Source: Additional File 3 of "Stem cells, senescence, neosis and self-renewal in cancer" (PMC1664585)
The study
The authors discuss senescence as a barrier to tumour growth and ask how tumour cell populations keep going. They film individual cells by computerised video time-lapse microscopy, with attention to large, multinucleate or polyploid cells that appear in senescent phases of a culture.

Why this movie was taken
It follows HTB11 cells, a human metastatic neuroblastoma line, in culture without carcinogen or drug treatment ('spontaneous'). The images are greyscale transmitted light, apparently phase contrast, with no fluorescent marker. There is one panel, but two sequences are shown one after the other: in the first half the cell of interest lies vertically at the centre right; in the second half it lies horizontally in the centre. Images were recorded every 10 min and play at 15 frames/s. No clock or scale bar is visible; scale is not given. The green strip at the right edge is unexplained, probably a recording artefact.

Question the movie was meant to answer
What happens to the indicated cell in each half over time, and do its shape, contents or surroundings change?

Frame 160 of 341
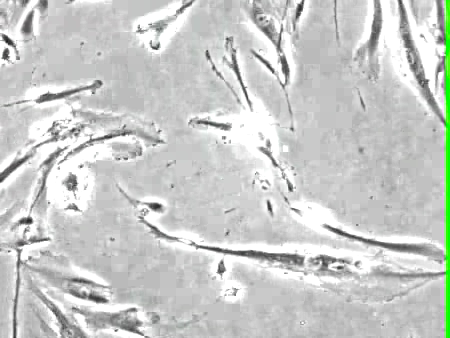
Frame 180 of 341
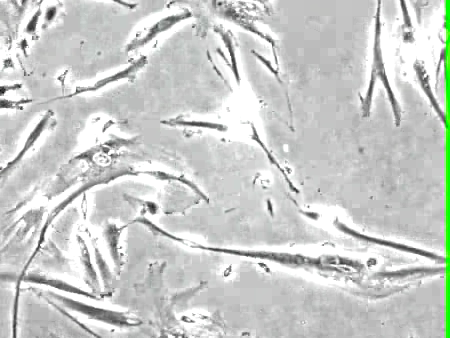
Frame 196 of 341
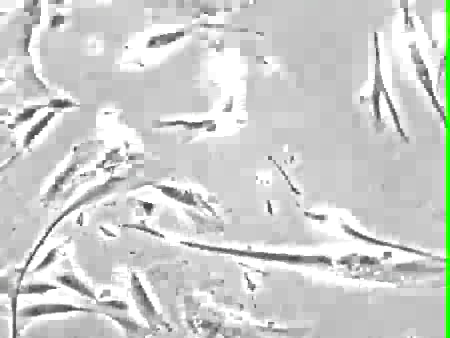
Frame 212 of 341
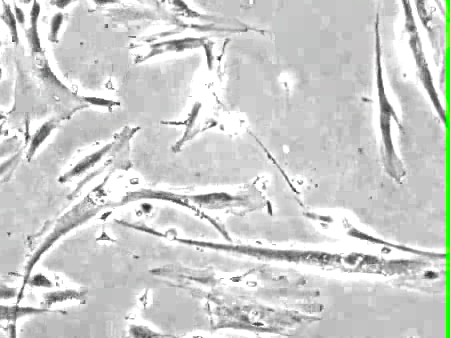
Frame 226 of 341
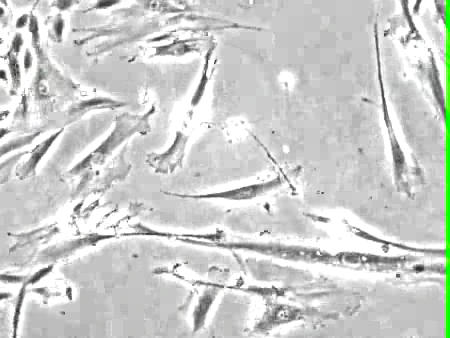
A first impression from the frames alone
A granule-filled ringed body disappears as several slender small bodies appear at the same spot. Seen: a round, bright-rimmed body with inner granules sits at the arch for about 9 h (clear at 166-185 and 204-214). By 224-226 it can no longer be recognised, and a refractile cluster there has opened into several slender, separately outlined bodies, which then spread out along the arch. Inference: this is the closest match in the movie to release of small cells from a large structured cell. Break-up of a vacuolated nucleus, release of an engulfed cell, or parting of small cells already stacked there would look the same. At least one small cell had crawled onto the arch beforehand, so arrival from outside is a real rival.

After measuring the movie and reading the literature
Small cells were there before spotted body blurred
A round spotted body in a flat neuroblastoma cell loses its outline within one 10-minute step, but small cells already lay on and beside it for hours, so the movie does not show it turning into small cells.

The first reader saw a ringed, granular body on an arched process vanish while several slender bodies appeared in its place, and thought this the movie's closest match to small cells leaving a large one. This is one event in one movie; sampled frames of 5 of 5 other movies showed no repeat.

What cannot be shown comes first. I tried to follow the body past frame 217 and could not prove it. Local matching fails at 217-218 and 221-222, the body changes more than its surroundings in 12 of 16 steps, and my dark-granule criterion also passes at 47% of random spots. So the later granule group at 218-221 and dark tip at 222-228 may or may not be the same body. There is no DNA or membrane label, so its nature is also untested.

What is seen is this. A light disc with a bright rim and dark dots is clear at 164-194 and, though distorted, still dotted to 217 while it shifts left and down. Its outline is lost within a single 10-minute step, 217-218, earlier than the first reader put it. The field does not drift, and no codec jump falls there.

The slender bodies are real but not simply new. Dark profiles lie against the disc from about 185, some 5 h before the outline goes, and small bodies sit in the halo through 206-216. Of four clear slender bodies at 224-225, 1 traces back to the halo, 1 probably to a dark cell lying on the disc, 1 may be a pear-shaped cell that was outside since frame 104 and reaches the arch at 222-223, and at least 1 has no earlier trace. Automatic counts were too noisy to settle the matter.

The best reading is a flat cell's nucleus with nucleoli, displaced or covered as its host narrows, while small cells resting on it spread out; about 60%, lowered after the failed test. Collapse of an engulfed cell or vacuole is the main rival, helped by the bright rim and abrupt loss. Release of small cells is not excluded, because of the untraced body, but no bud was seen.

The source paper offers the movie as spontaneous neosis but names two other cells; its one figure is a drawing. Small cells leaving giant cells is already a published claim, tested elsewhere with single-cell cloning that removes bystanders. Here bystanders are present, so I score it low.

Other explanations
Engulfed cell or dotted vacuole that collapses or opens: about 15%. For: very bright round rim; abrupt loss at 217-218 with thin dark lines becoming distinct in the same step. Against: no body seen leaving it; small bodies precede.
Hidden by halo, saturation or compression: about 10%. For: saturated halo beside it, blocky patches at 222-228. Against: no codec jump at 217-218.
Nuclear break-up: about 7%. For: clumped granules at 218-221. Against: the streaked cell neither rounds nor blebs to about 234.
Release of small cells (neosis): about 5%. For: at least 1 of 4 slender bodies is untraced; the authors assign the movie to neosis. Against: no bud seen; 1 of 4 secure and 1 of 4 probable earlier traces. Births before about 160 cannot be judged.
Other or unclear: about 3%.

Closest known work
Nearest: PMC1664585 (opened), the source; says giant cells, including HTB11, bud small Raju cells. Same movie, different cells; no bud seen here. Nothing new is left over beyond at least one untraced small body.
PMC8334289 (opened): 4T1 giant cells by time-lapse and single-cell cloning, which removes bystanders; here bystanders are visible.
PMC11394378 (opened): commentary on nuclear budding and bursting; no test of this movie.
PMC8334291 (opened): neuroblastoma cultures mix neuroblastic and substrate-adherent cells; an ordinary setting, not this event.
PMC10907354 (search result, not opened): entosis review, background to the engulfed-cell rival.

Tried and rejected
Automatic tracking jumped to neighbours near 168 and after about 213. Hand-seeded granule centroids gave a smooth-looking path, but the dark-pixel test passes at 47% of random seeds and local matching fails at 217-218 and 221-222, so I withdrew the claim that the disc is followed to 228 and that it clearly ends away from the slender bodies. Threshold counts were too noisy. Size comparison with nuclei in the same movie was inconclusive.

